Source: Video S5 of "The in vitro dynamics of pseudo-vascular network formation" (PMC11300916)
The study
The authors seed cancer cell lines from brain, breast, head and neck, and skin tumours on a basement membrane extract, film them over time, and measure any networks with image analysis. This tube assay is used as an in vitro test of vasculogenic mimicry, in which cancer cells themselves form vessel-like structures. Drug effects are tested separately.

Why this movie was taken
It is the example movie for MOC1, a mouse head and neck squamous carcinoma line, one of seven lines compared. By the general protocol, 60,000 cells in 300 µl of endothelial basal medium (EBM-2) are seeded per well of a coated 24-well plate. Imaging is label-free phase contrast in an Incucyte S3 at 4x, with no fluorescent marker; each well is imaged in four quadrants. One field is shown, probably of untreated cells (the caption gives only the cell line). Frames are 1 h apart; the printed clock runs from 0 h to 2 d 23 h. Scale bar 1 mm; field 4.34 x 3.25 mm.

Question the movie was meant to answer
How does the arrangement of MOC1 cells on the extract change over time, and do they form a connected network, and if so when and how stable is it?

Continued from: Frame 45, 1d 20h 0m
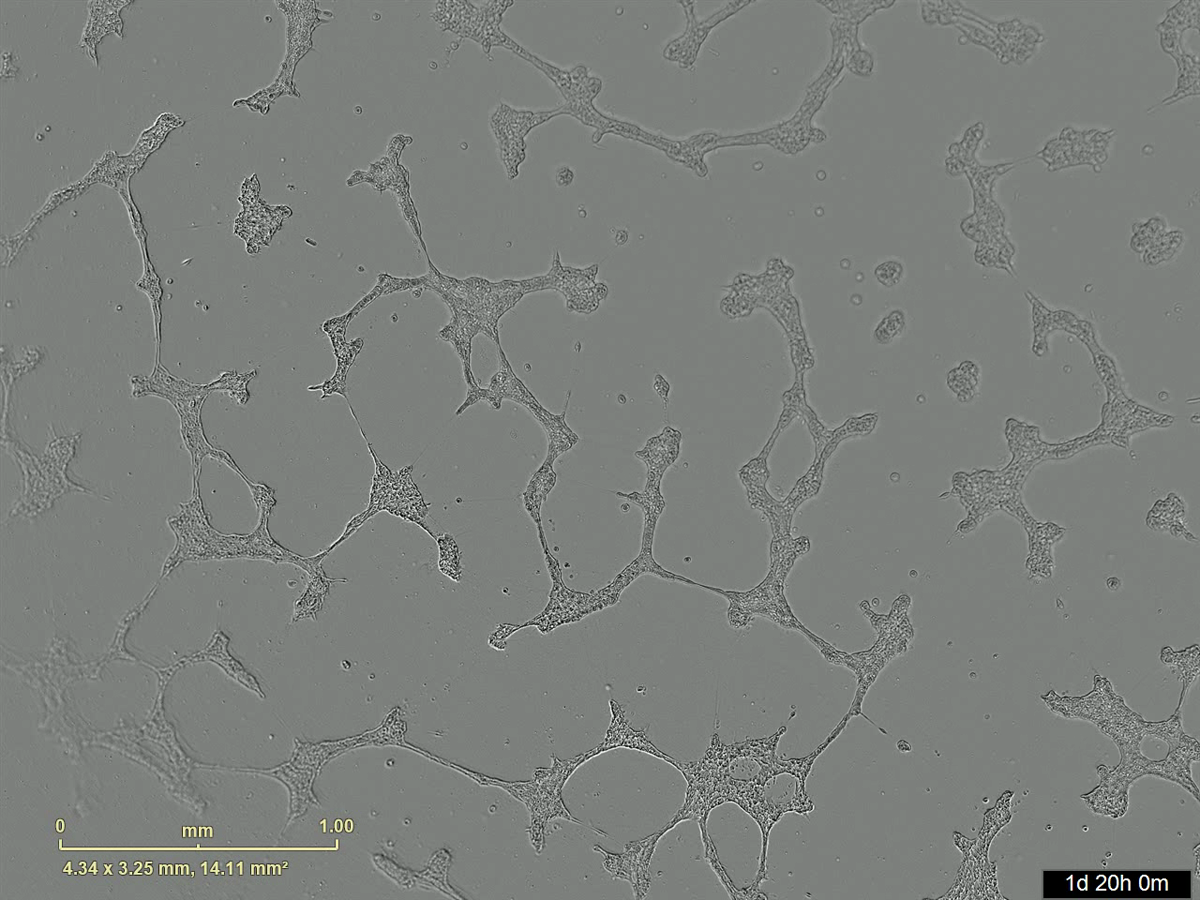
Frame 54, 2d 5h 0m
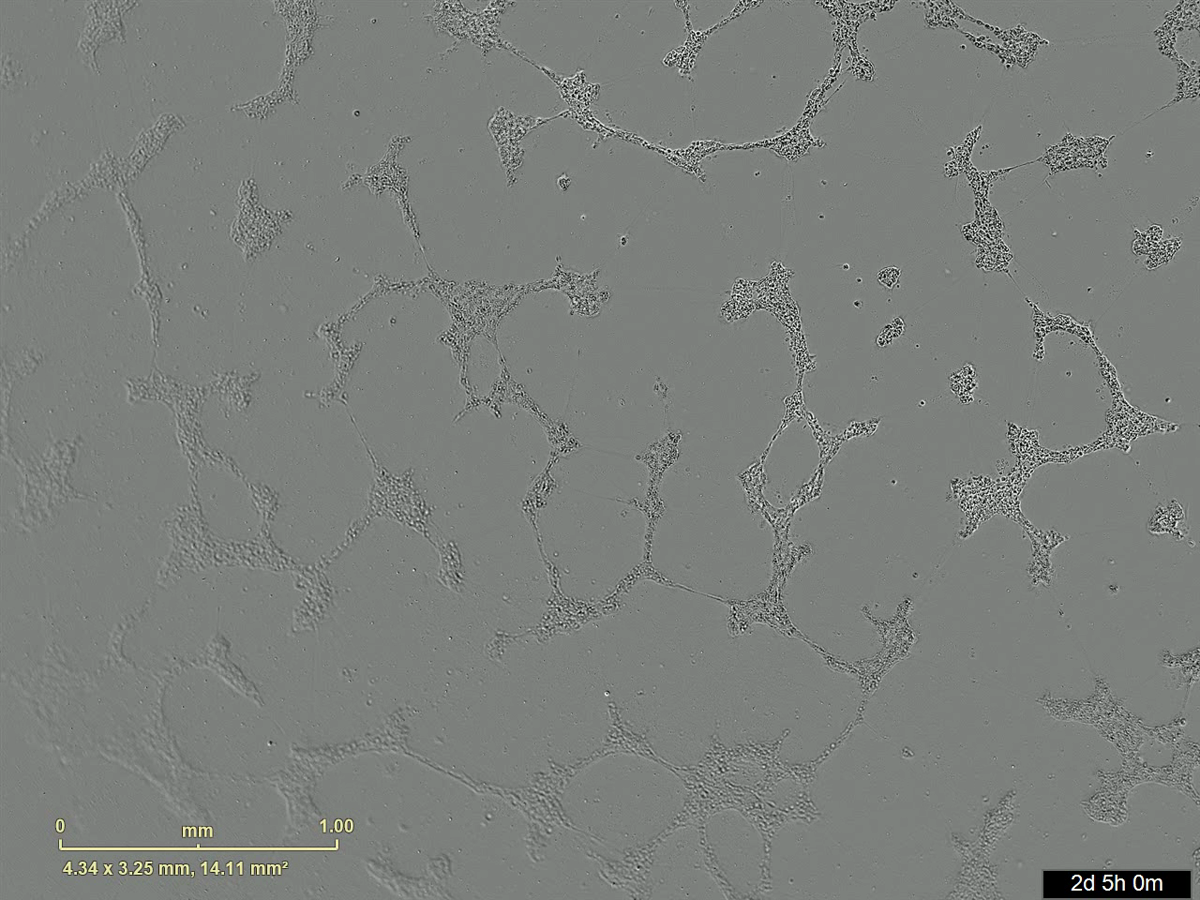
The MOC1 network keeps its plan for these nine hours, but the cells within it continue to lose their smooth, compact packing. Nearly all major junctions, the small central rings and the bridge to the right-hand cluster stay in place. The beading already visible in the left-central junction spreads: through 2d 4h, cells along the central cords grow steadily more granular, with rounded bodies standing out and edges becoming ragged. The last-hour focus shift exaggerates this on the right and blurs the well-edge side, but does not explain the earlier trend.

Cells are probably rounding in place as junctions and spreading weaken, perhaps from declining viability in ageing medium; without a death marker, apoptosis cannot be confirmed. With little recoil or new protrusion, the shape may now persist through residual anchorage rather than active remodelling.

Two slim cords nevertheless thin further. Toward the well edge, the long upright cord tapers to a fine thread just above its junction by 2d 4h. When the right side sharpens at 2d 5h, the short cord from the upper right column to the loop below it is also reduced to a fine thread. The strand from the upper right clump to the column beside it remains, and its other link stays a faint thread, so losses there are real and not only blur.

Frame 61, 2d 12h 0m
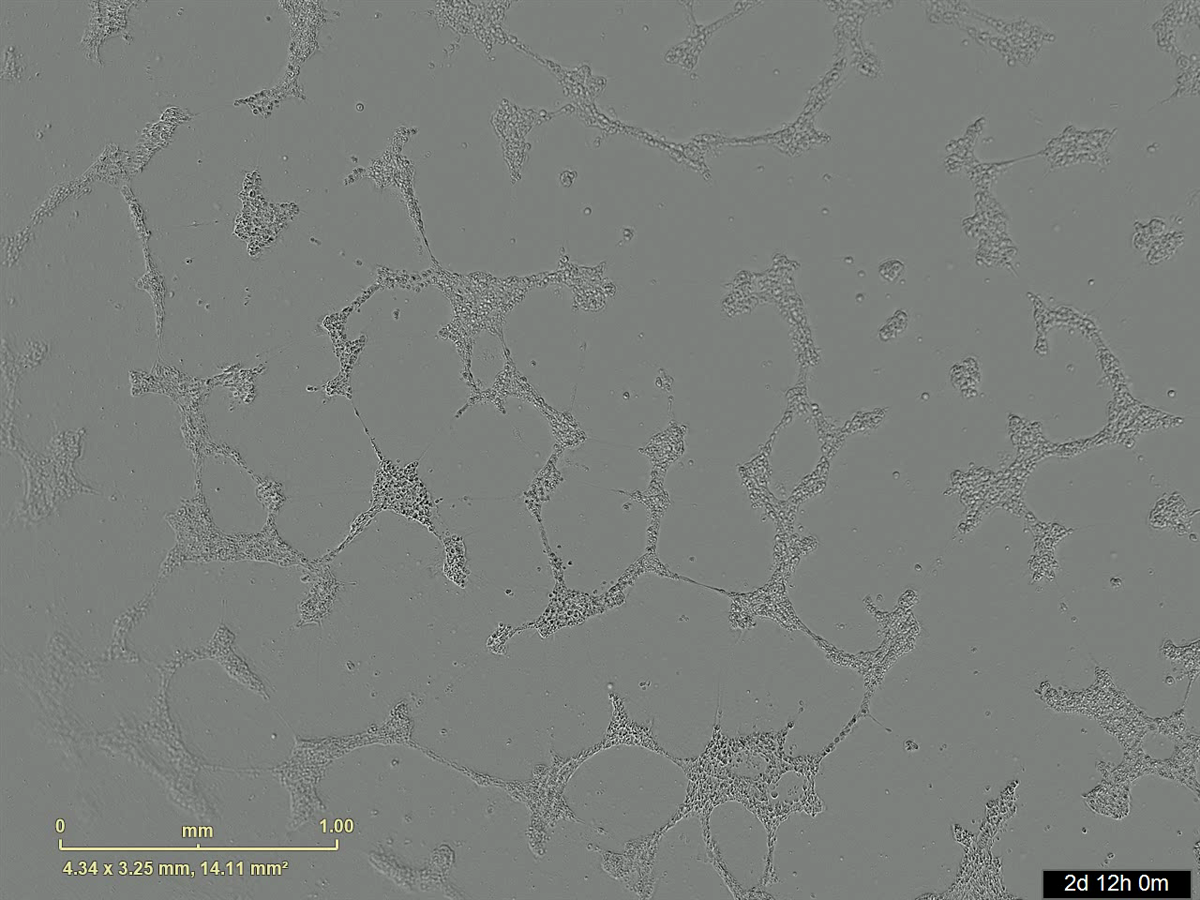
The MOC1 network is close to static: over these seven hours the cells keep its main junctions, central loops and long cords in place, with no clear break in a major link. Focus alternates between the two sides, but when the right side sharpens again at 2d 10h, its cords closely match those at 2d 5h, so its present softness is not new rounding or spike loss. The strand tethering the upper right clump persists, supporting a real connection there.

Cells in the now-sharp left and lower groups are also beaded and ragged, suggesting that loosened packing is widespread, although focus accentuates their texture. Weak traction, perhaps from declining viability, would explain shape without movement; balanced tension in living, anchored cells would too, and neither can be tested without a viability marker. A fine line from the central junction's right arm toward a small nearby body, clear at 2d 10h, hints at some residual protrusion, or merely taut gel.

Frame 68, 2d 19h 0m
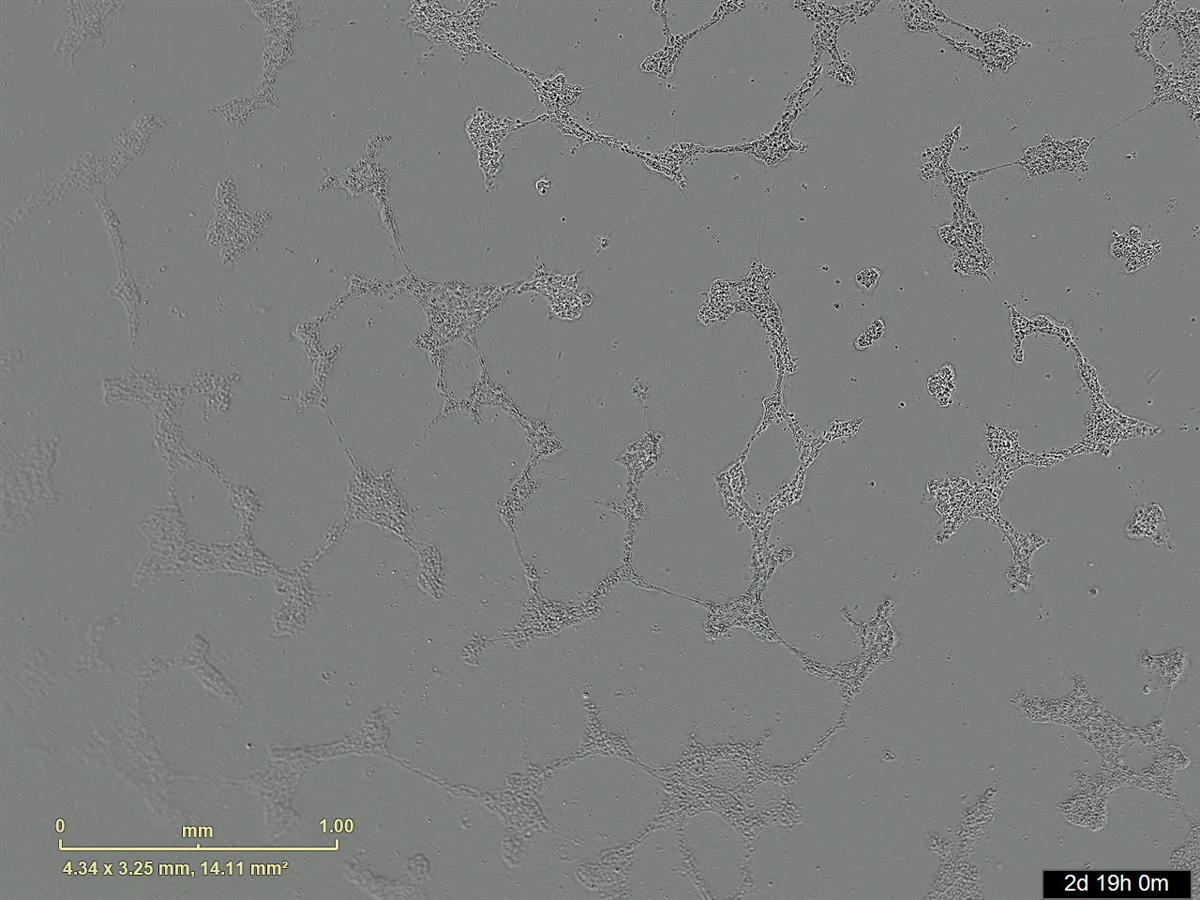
The MOC1 network has essentially stopped remodelling: over these seven hours the cells keep every major junction, loop and long cord that can be followed, and even the small isolated clumps hold their positions relative to their neighbours once the whole-field shift is discounted. The sharp crispness now on the right comes and goes with focus, so it is not a change in the cells.

That focus shows fine tethers between groups there, including one from the upper right clump toward the cells at the field edge, and the free end of the right-hand loop pointing at the tip of the column above. They were probably present while blurred. Such strands, whether cell processes or taut gel, do not restore cellular cords.

Cells remain beaded and ragged, without recoil or clear regrowth. Gel anchorage with little net traction probably preserves the pattern, so persistence of shape does not prove viability.

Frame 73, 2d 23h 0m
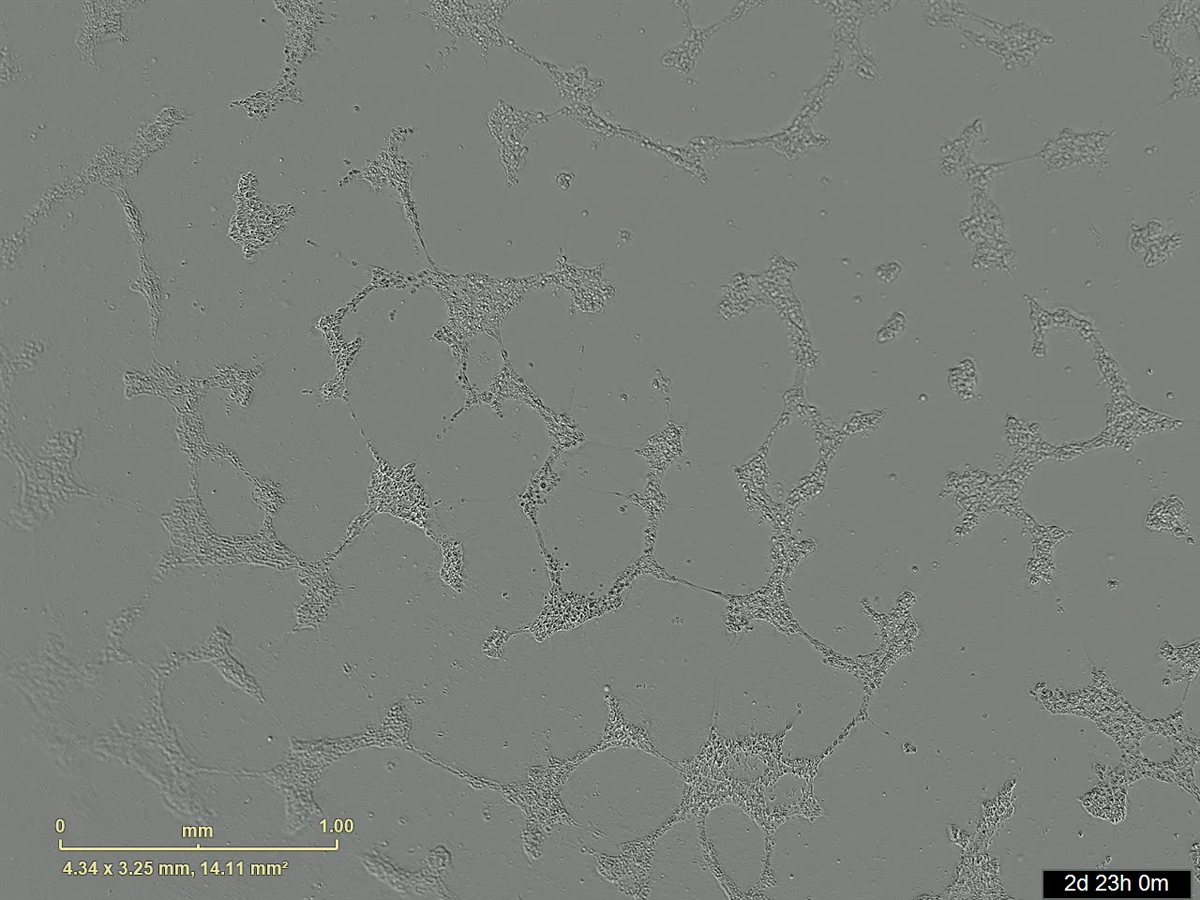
The MOC1 network ends the movie in its plateau: over these four hours the cells make no clear new link and lose none that can be followed. The focus change at 2d 21h softens the right-hand groups within a single hour, but their outlines and the tether to the upper right clump persist, so this is not cell rounding or loss. On the now-sharp left, cells still form cords, closed loops and thin bridges between junctions, and many look granular, with rounded bodies along their edges.

Gel anchorage and residual adhesion probably hold this shape with little net traction; whether the cells are alive remains untested.

Taken together, MOC1 cells do connect, reaching a field-spanning mesh by about 8–9 h, but that state is transient. They coarsen it, lose a first weak link by 13 h and many more from about 16 h into the second day, then leave a disconnected pattern that barely changes. The layout outlasts its full connectivity, and nothing here shows a lumen or flow.

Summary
MOC1 cells build a network by gripping the gel, elongating, joining and probably pulling on one another through actomyosin. At 1 h they are dispersed, rounded single cells; the mesh at 0 h is most likely condensation or liquid film. They barely move in the next hour, while a few spindles appear by 2 h and more by 3 h. Star-like groups and chains follow at 4–5 h, and by 8–9 h cords enclose gaps across most of the field. Cells then consolidate: enclosed gaps are most numerous at about 11 h, loose cells dwindle and junctions broaden by 13 h. A first link parts by 13 h and many follow from about 16 h into the second day, merging gaps into large openings and isolating clumps, while thicker cords and a few rings survive. Remodelling slows after about 1d 10h. By 1d 20h cells in some junctions look rounded and granular, and this spreads, yet the remaining layout barely changes through 2d 23h. Tension outlasting adhesion in thin cords probably explains the pruning, with weakening gel anchorage or cell death as alternatives. Contraction, adhesion and viability were not measured.

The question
MOC1 cells do form a connected network, but its full connectivity is transient. The movie answers this clearly for sequence and approximate timing, and partly for stability. Dispersed cells (1 h) become local chains (5 h) and a polygonal mesh spanning most of the field (8–9 h). It coarsens by merging and then increasingly by breaking (13–18 h); enclosed gaps roughly halve between 18 and 21 h, and by about 1d 5h the well-resolved region has split into several pieces. The pattern is largely unchanged from 1d 20h to 2d 23h. Shape is therefore more durable than connectivity. Shifting focus, several unreadable scans and unresolved fine tethers make exact break times and counts uncertain. One field cannot show variability between wells, and nothing here demonstrates a lumen or flow.

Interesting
First, spindles line up in open gaps between facing junctions (13–18 h), and fine streaks span gaps, clearest at 1d 0h. Cells may sense one another through strained gel, but at 20–21 h streaks appear along the line of a cord that has just parted, so some are remnants of lost bridges. Confidence is moderate for alignment, low for mechanism; embedded beads, labelled membranes and myosin inhibition could separate gel strain from thin processes.

Second, broad loops are not the durable part of this network. In the well-resolved region about five of seven loops at least 300 µm across opened between 1d 0h and 1d 6h and the rest by 1d 12h, whereas a couple of rings under about 200 µm stayed closed to the end. Most gaps were lost because a slender bordering cord parted, and only a few small holes filled in. Cord width may set survival by sharing the load. Confidence is moderate for the pattern, low for the cause; tracking link width against lifetime, laser-cutting cords and perturbing E-cadherin would test it.

Third, the layout persists after cells turn granular, and separated clumps barely move, only a few micrometres in several hours. Anchorage may preserve a pattern that cells no longer actively maintain. Confidence is high for the persistence, low for the cause; viability and caspase dyes, fresh medium, and late myosin inhibition or gel digestion would distinguish living tension from a passive remnant.

